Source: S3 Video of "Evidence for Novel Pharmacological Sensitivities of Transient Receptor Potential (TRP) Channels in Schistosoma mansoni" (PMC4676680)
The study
The authors expose the parasitic flatworm S. mansoni at several life stages to compounds known to act on mammalian TRP ion channels, such as capsaicin (a TRPV1 activator), and record how the worms move. Earlier genome searches found no TRPV genes in schistosomes.

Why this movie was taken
It is the drug-treated half of a before/after pair. It shows cercariae (free-swimming larvae) in 60 µM capsaicin, starting about 2.5 min after exposure; S2 Video shows the same animals before the drug. Single panel, greyscale, no fluorescent marker or genetic change described; the animals appear bright on a dark background. No clock, scale bar or labels are visible. The companion S2 Video was taken at 2 frames per second for 150 s; the rate for this movie is not stated separately and is probably the same, but the file has 250 frames, so the exact duration is unsure.

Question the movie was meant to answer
How do cercariae move and behave in the presence of 60 µM capsaicin?

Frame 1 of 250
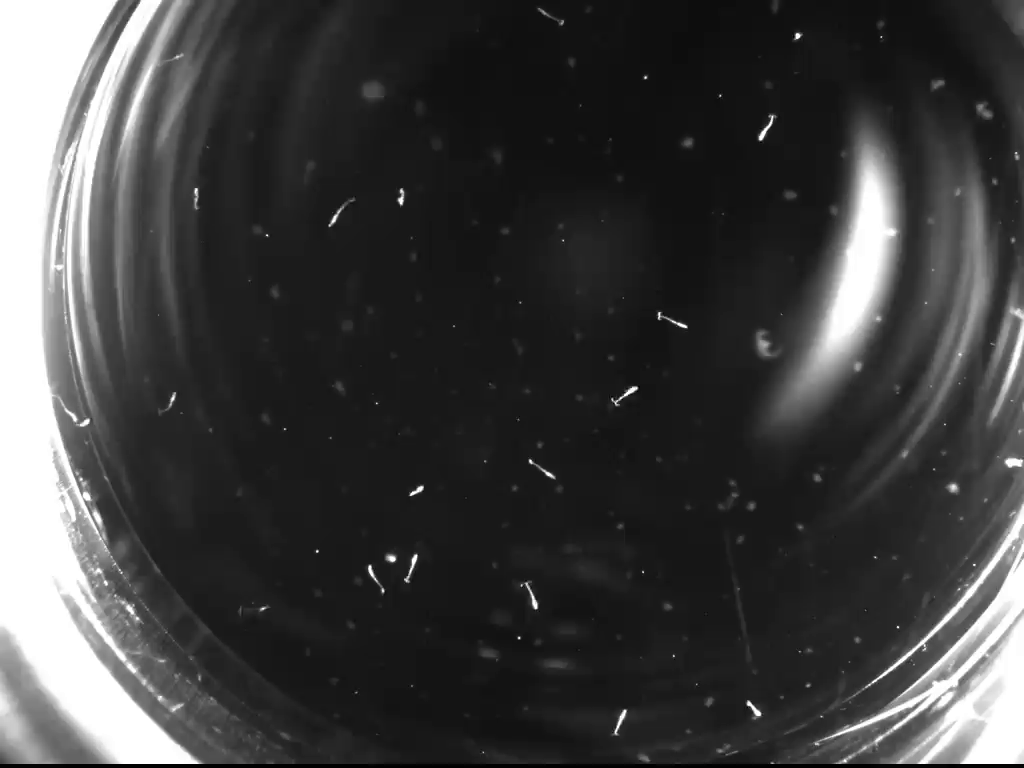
Each *Schistosoma mansoni* cercaria is a non-feeding larva that runs on stored glycogen and has hours to find human skin. Its head carries the suckers and penetration glands. Its muscular tail ends in two short branches, the furcae, and is lost at skin entry. From other work, cercariae swim in bursts, mostly tail first, as nerve-driven contractions on alternate sides bend the tail. Between bursts they sink with the furcae spread, which slows the fall.

Capsaicin opens TRPV1 in mammals, letting in sodium and calcium and depolarising sensory neurons. Since schistosomes have no TRPV genes, any response here must come through another target, perhaps a different TRP channel, or from a nonspecific effect on membranes or muscle.

About 2.5 min into 60 µM capsaicin, more than a dozen cercariae lie scattered singly through the dish. Many are structurally whole: the close-up shows a thick head, a thin tail and a furcal crossbar still joined, so the drug has not caused wholesale tail loss. Several bodies are nearly straight with furcae spread, while others are curved. The straight posture fits normal rest, but also a stalled or paralysed tail, and one frame cannot separate these. Whether tails beat, and how often, is what the next frames must show.

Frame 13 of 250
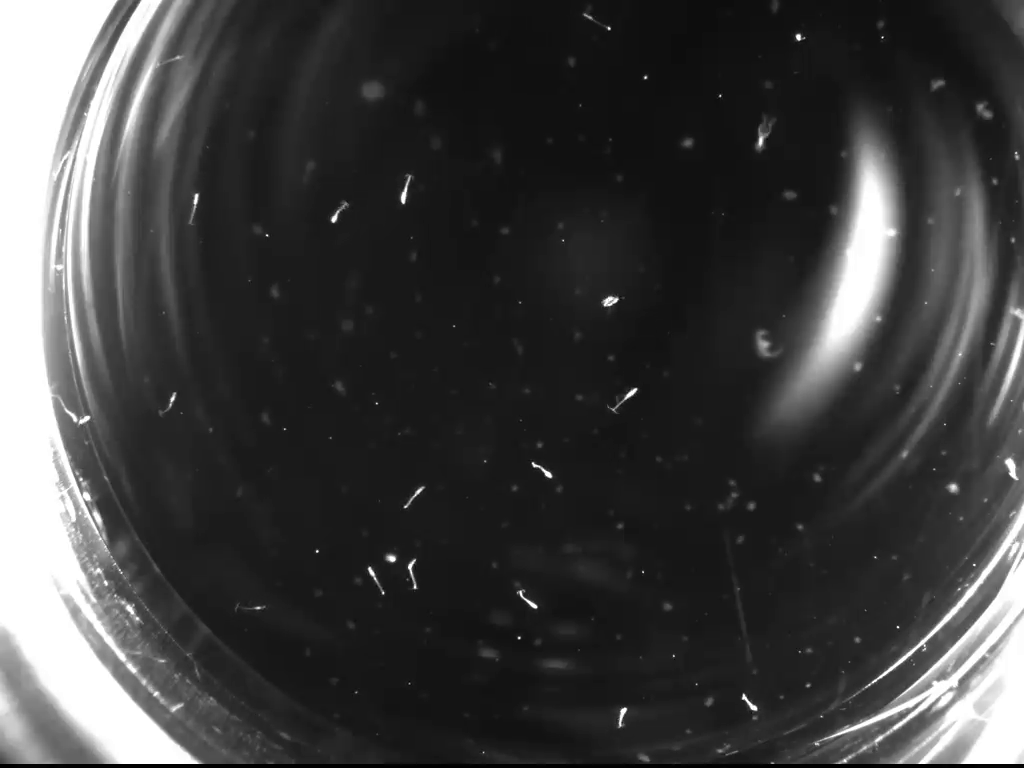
The tails are not paralysed: nerve and muscle still drive contraction in most of these cercariae, but few of them turn it into travel. Near the middle of the dish, one larva stays straight with furcae spread, then launches. Its outline doubles as the tail beats faster than the camera can follow, and it moves about two body lengths furcae first, the normal swimming direction. Another animal near the top edge shifts by over a body length, and one to the right of it ends with its tail fanned by beating.

Their neighbours act differently. The larva below mid-dish repeatedly shortens, hooks and re-extends, and its tail blurs with beating in three separate frames, yet its head stays almost fixed. Its tail can therefore beat; the bouts are probably too short to give thrust, or a sucker holds the dish. A few animals barely move. In the undrugged dish of S2, by contrast, swimmers beat in frame after frame and cover about a body length per frame along looping paths, while a few rest straight. The launch here stops within about five frames, so sustained swimming is what looks reduced.

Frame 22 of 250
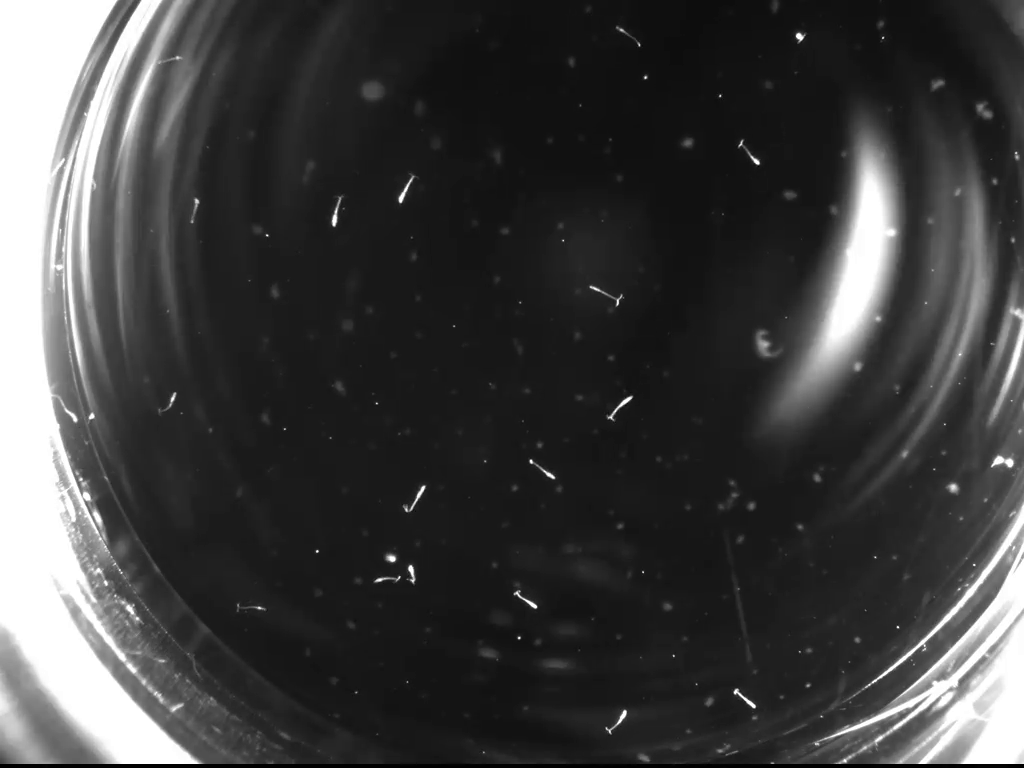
The cercariae still produce brief bursts of tail contraction, but most end within about a body length of where they began. The mid-dish larva stays compact for several frames, either seen nearly end-on or strongly shortened. Its tail then blurs with one bout of beating, and it comes to rest straight with furcae spread, almost where it was. The larva below it shortens, re-extends, blurs and straightens again with little net travel. The one near the right-hand glare, fanned by beating before, bends, straightens and then holds still. Only the larva at the top edge shifts by about a body length.

Each muscle contraction is followed by relaxation, which argues against rigid, sustained paralysis in these animals. The weak step is probably keeping the left-right rhythm going long enough to swim, perhaps in the nerve circuits driving the tail. Pauses alone would be normal, but undrugged swimmers in S2 keep beating through many successive frames, whereas these bouts last one or two. Fast beating may also fall between frames, though lasting travel would still show.

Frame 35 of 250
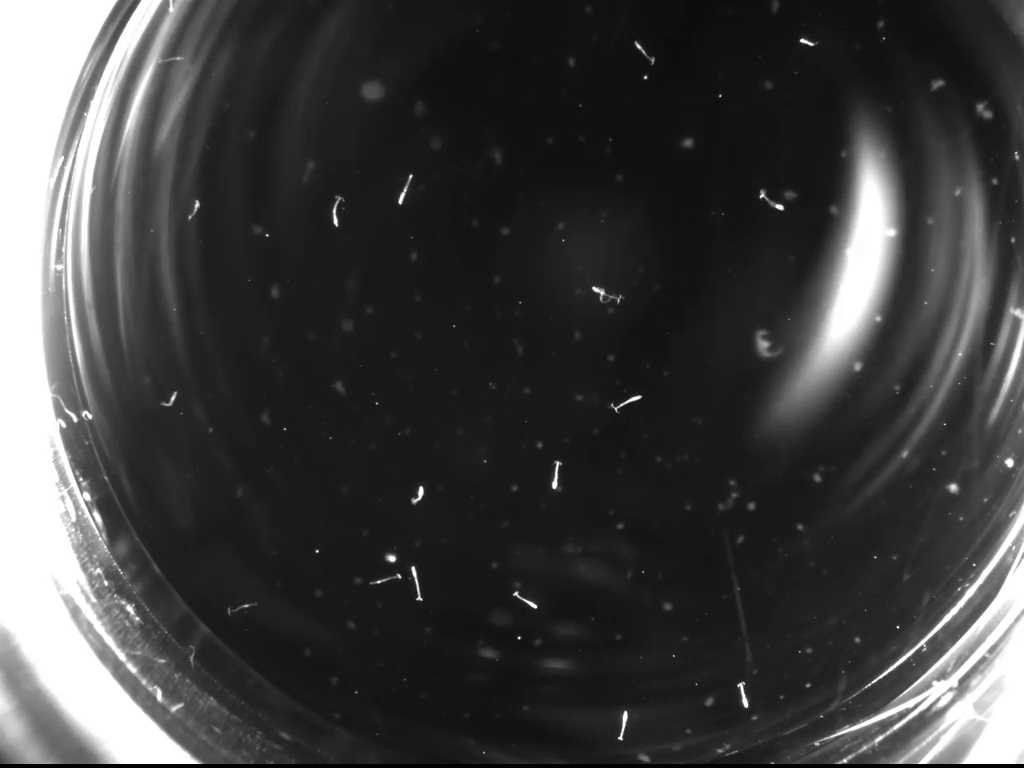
The cercariae keep cycling between rest, short beating bouts and slow shortening, and beating now turns several of them more than it carries them. The larva below and left of mid-dish breaks into a blurred, curling bout, then holds straight with furcae spread, rotated but less than a body length away. Two near the lower rim also end at new angles. Probably the left-right bends are too few or too uneven for straight thrust.

The larva by the glare shows that its earlier stillness was a pause, since it beats for three frames in a row and travels about one and a half body lengths. Its head leads and the looped tail trails in each of those frames, so this is head-first swimming, the reverse of the usual direction.

The larva just below mid-dish shortens, then blurs and curls its tail through one bout, straightens, and shortens and lengthens again, all nearly in place. Longitudinal muscle probably shortens it, with circular muscle and elastic recoil restoring length. Bouts start at different times, and the mid-dish larva begins beating only at the end, so each animal probably times its own activity.

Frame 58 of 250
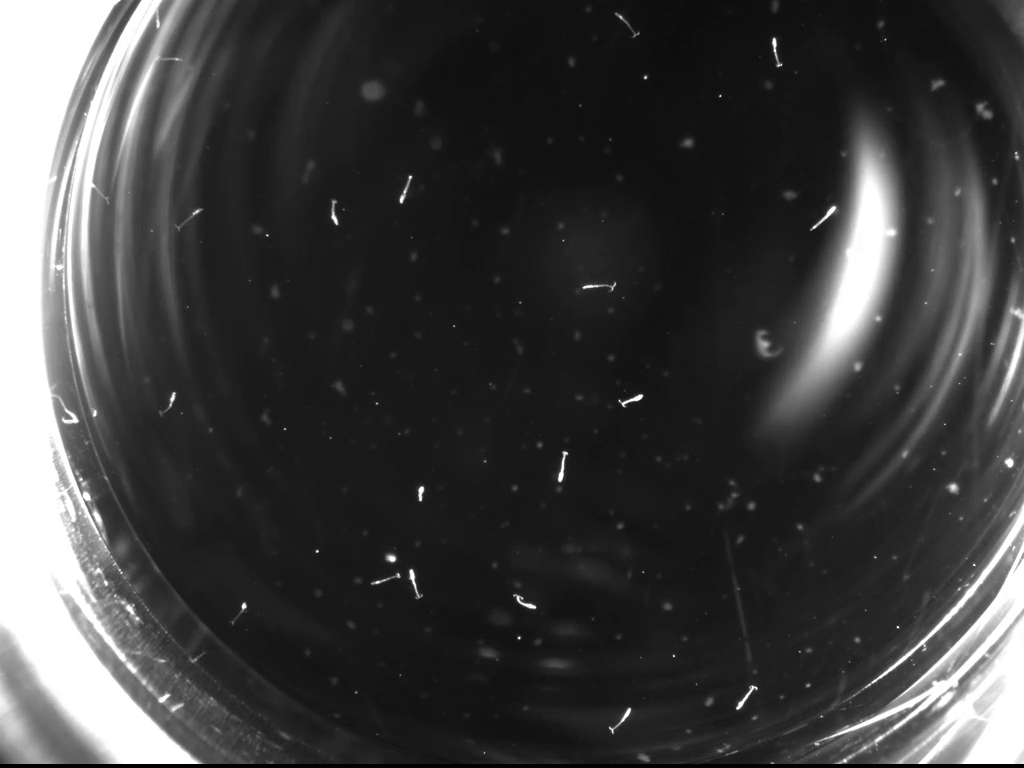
Stretching, shortening and brief beating alternate in the cercariae of the central dish, with little net travel. The mid-dish larva completes its bout in crossing loops about a body length away on its head side, then drifts back within a few frames and beats once more later. It and the two below it change length repeatedly, in some cases nearly twofold, and those two also fan their tails in several frames. Some look thinner when long and thicker when short, which favours real shape change at constant fluid volume over mere tilting. Circular muscle probably squeezes the body longer and longitudinal muscle pulls it back. In other work, cercariae on a surface creep this way using their suckers, but attachment is not resolved here.

Swimming remains possible. The larva by the glare hooks and shortens, straightens and rests, then beats, travels well over a body length and turns; two near the top edge also relocate by about a body length. These moves come late and abruptly, so tail drive is intermittent rather than lost. Several others hardly move, including the close pair at lower left, while one near them hooks its tail in place. The varied states argue against uniform paralysis. Animals at rest in S2 mostly hold straight, so this stationary writhing is probably promoted by the drug.

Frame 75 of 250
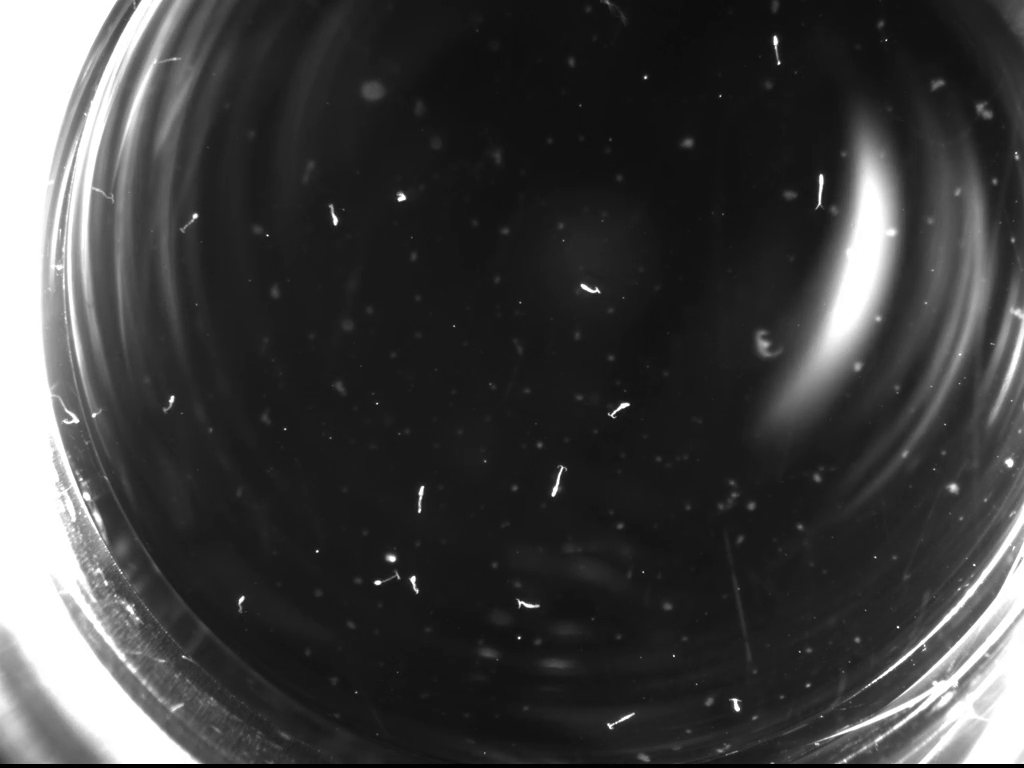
The cercariae keep contracting, but almost none of that effort becomes travel in this interval. The larva just below mid-dish shows this best. Its tail blurs into a doubled, lens-shaped outline, shortens, blurs again, then straightens with furcae spread before shortening once more, all within a body length. That outline suggests bending to both sides, so this animal has the left-right rhythm. Probably its bouts are too short to give thrust, or a sucker is holding the head; the frames cannot tell these apart.

The mid-dish larva lengthens and shortens repeatedly in place. The larva by the glare hooks, turns about a quarter circle, pauses, then turns again and shifts about a body length.

Activity also reaches quieter animals: the one at upper left of centre holds straight, then becomes compact, and one of the lower-left pair shortens and kinks. The larva near the top right stays straight and still, so activity remains uneven between individuals.

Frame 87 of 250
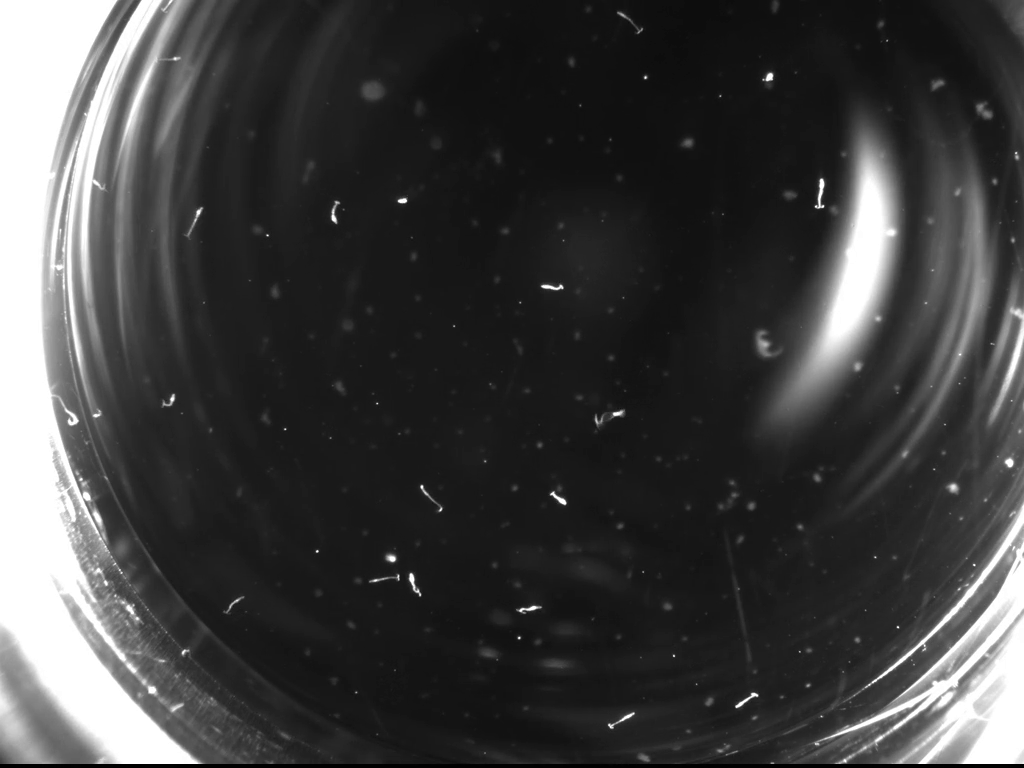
The cercariae can generate full left-right bending, but it still comes in very short bouts. The mid-dish larva shows this most clearly: it extends and rests with furcae spread, then blurs into a chain of crossing loops, and stops about a body length away on its head side. The crossings suggest that head and tail both swing, with nodes between them, as alternating contraction would produce in a body free of the substrate. A missing left-right rhythm is therefore unlikely in this animal; ending the bout early is probably what limits its travel.

The larva below it also stretches thin, shortens, then beats. There the tail blurs while the head stays sharp and almost in place, so drag on a bulky head or sucker attachment may hold it. Another, left of these, fans its tail around a nearly fixed head, then straightens.

The top-right larva, still before, moves about a body length and becomes compact, so its stillness was a pause. One near the lower rim hardly changes.

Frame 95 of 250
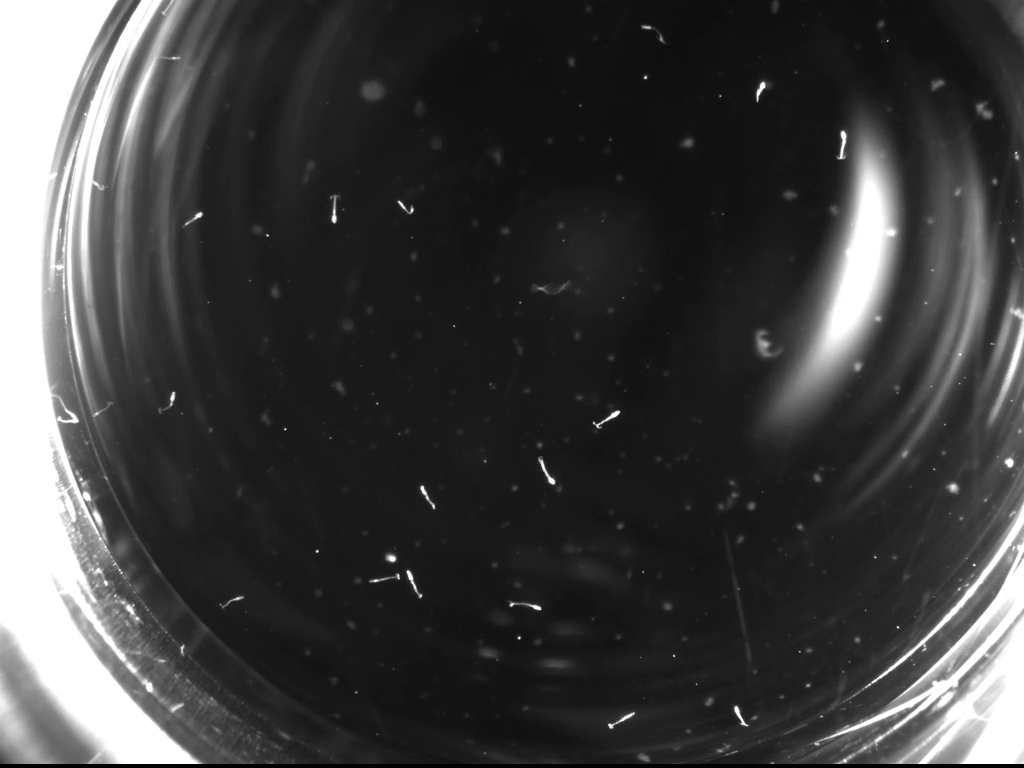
The cercariae show that beating can drive travel or be spent in place, so how long a bout lasts is only part of the story. The larva by the glare again swims head first: its tail fans behind a sharper head, carries it well over a body length, and it then rests straight with furcae spread. The reversed direction therefore recurs in this animal.

The mid-dish larva again forms crossing loops, in two closely spaced frames, yet its centre hardly shifts. My idea that early stopping limits its travel is therefore weakened, although the bout is still under way. Its head swings too, so firm sucker attachment is unlikely here; opposing or poorly timed bends may cancel the thrust. The larva below it fans its tail through several frames around a nearly fixed head, where attachment remains possible. The next one down beats twice in quick succession, straightening for only one frame between, and gains about two-thirds of a body length furcae first.

The nearly still animals near the lower rim and at lower left show that activity remains uneven.

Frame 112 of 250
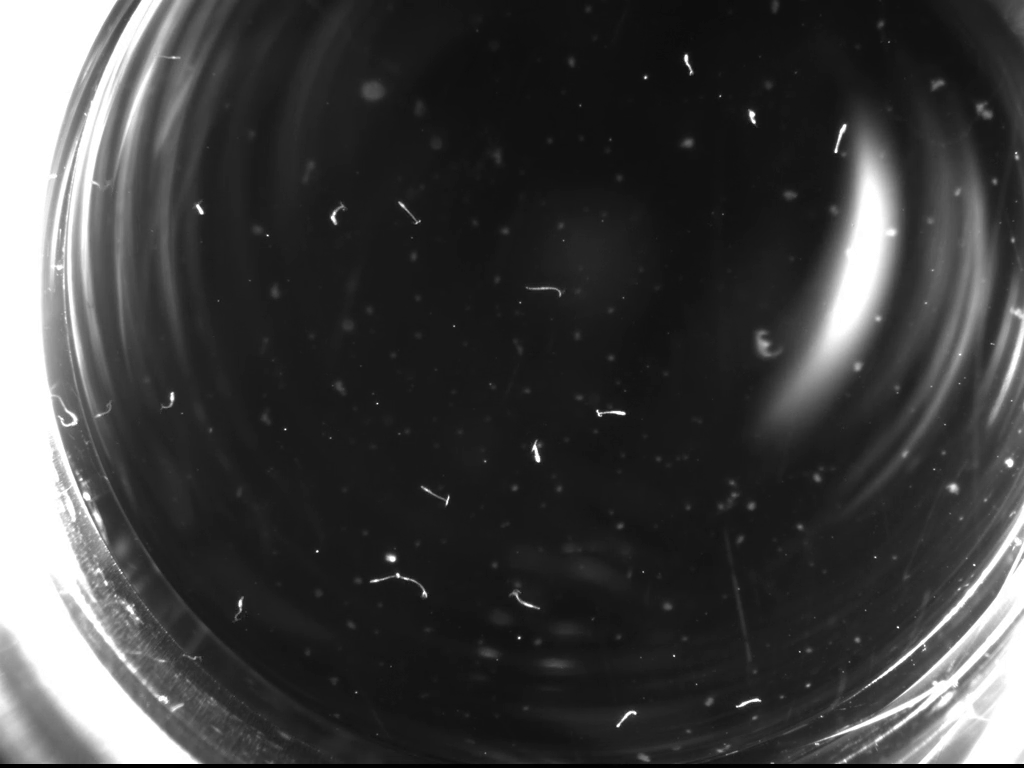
Beating and shape change in place both continue in these cercariae, and the mid-dish larva's bout ended without useful travel. It straightens with furcae spread, folds into a compact S, straightens again, shortens, extends and finally hooks its furcal end, all almost where it began. Its quick re-extension argues against lasting spasm, and probably reflects longitudinal muscle contracting and relaxing in turn.

The larva just below it shortens and re-extends, and pivots around two brief beating bouts. The next one down hooks, blurs its tail, straightens, then blurs again, gaining about four-fifths of a body length furcae first. The larva by the glare beats in a single frame, bends once, then rests straight. The one near the top right looks compact in most frames, either held shortened or seen end-on, but briefly shows doubled outlines and shifts by nearly a body length, so its tail is probably still beating.

Of the lower-left pair, one holds nearly still while its neighbour arches away, their near ends touching; contact or attachment may limit its travel. Animals near the lower rim now bend or pivot, so their stillness was a pause. The top-edge larva still travels over a body length, but gradually, mostly early on.

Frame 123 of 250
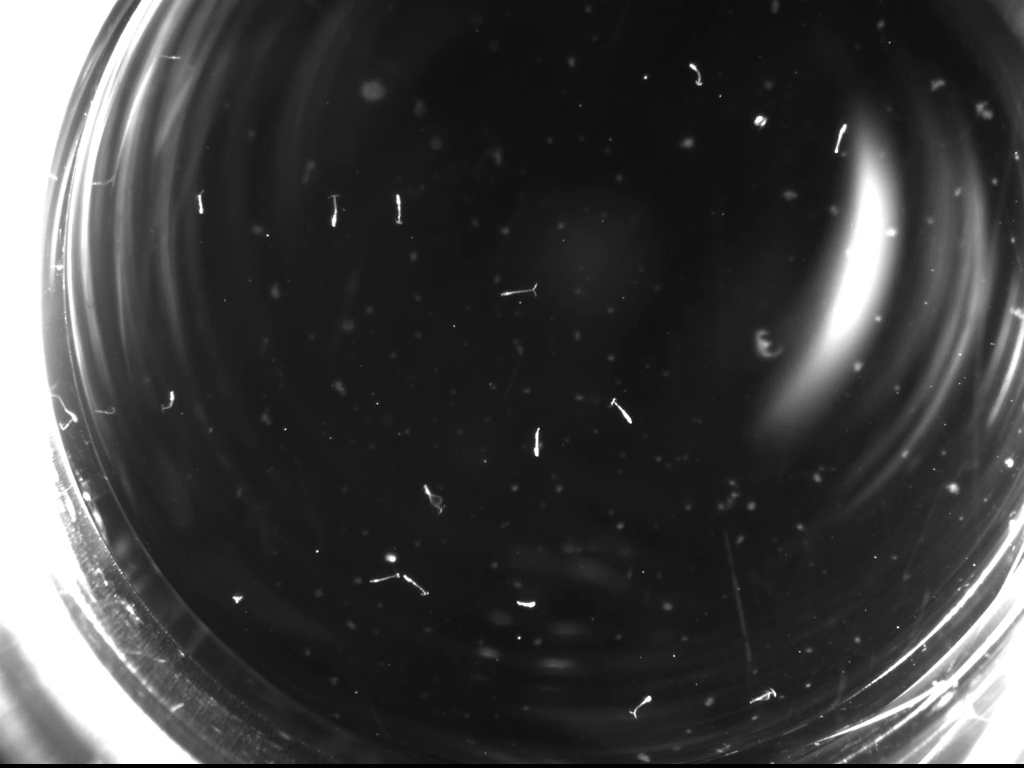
The cercariae are still contracting and relaxing largely in place, and beating is brief. The larva between mid-dish and the lower end of the glare rests straight, blurs in one bout, then lies rotated by about 50 degrees but barely displaced. It promptly shortens to roughly half and re-extends, so a swimming bout can run straight into slow shape change in one animal.

Near the lower rim of the central group, another larva blurs, then lengthens and shortens twice, thicker when short. This repeated cycle probably reflects alternating longitudinal and circular muscle, again not lasting spasm. In the lower-left pair, the arched animal straightens, draws its tail toward its head, then extends. Its head stays nearly fixed with a small gap now visible, so sucker attachment to the dish seems likelier than tethering to its neighbour.

The mid-dish larva shifts about two-thirds of a body length head first. The compact top-right larva briefly appears ring-shaped, perhaps curling, while the straight one beside the upper glare stays still.

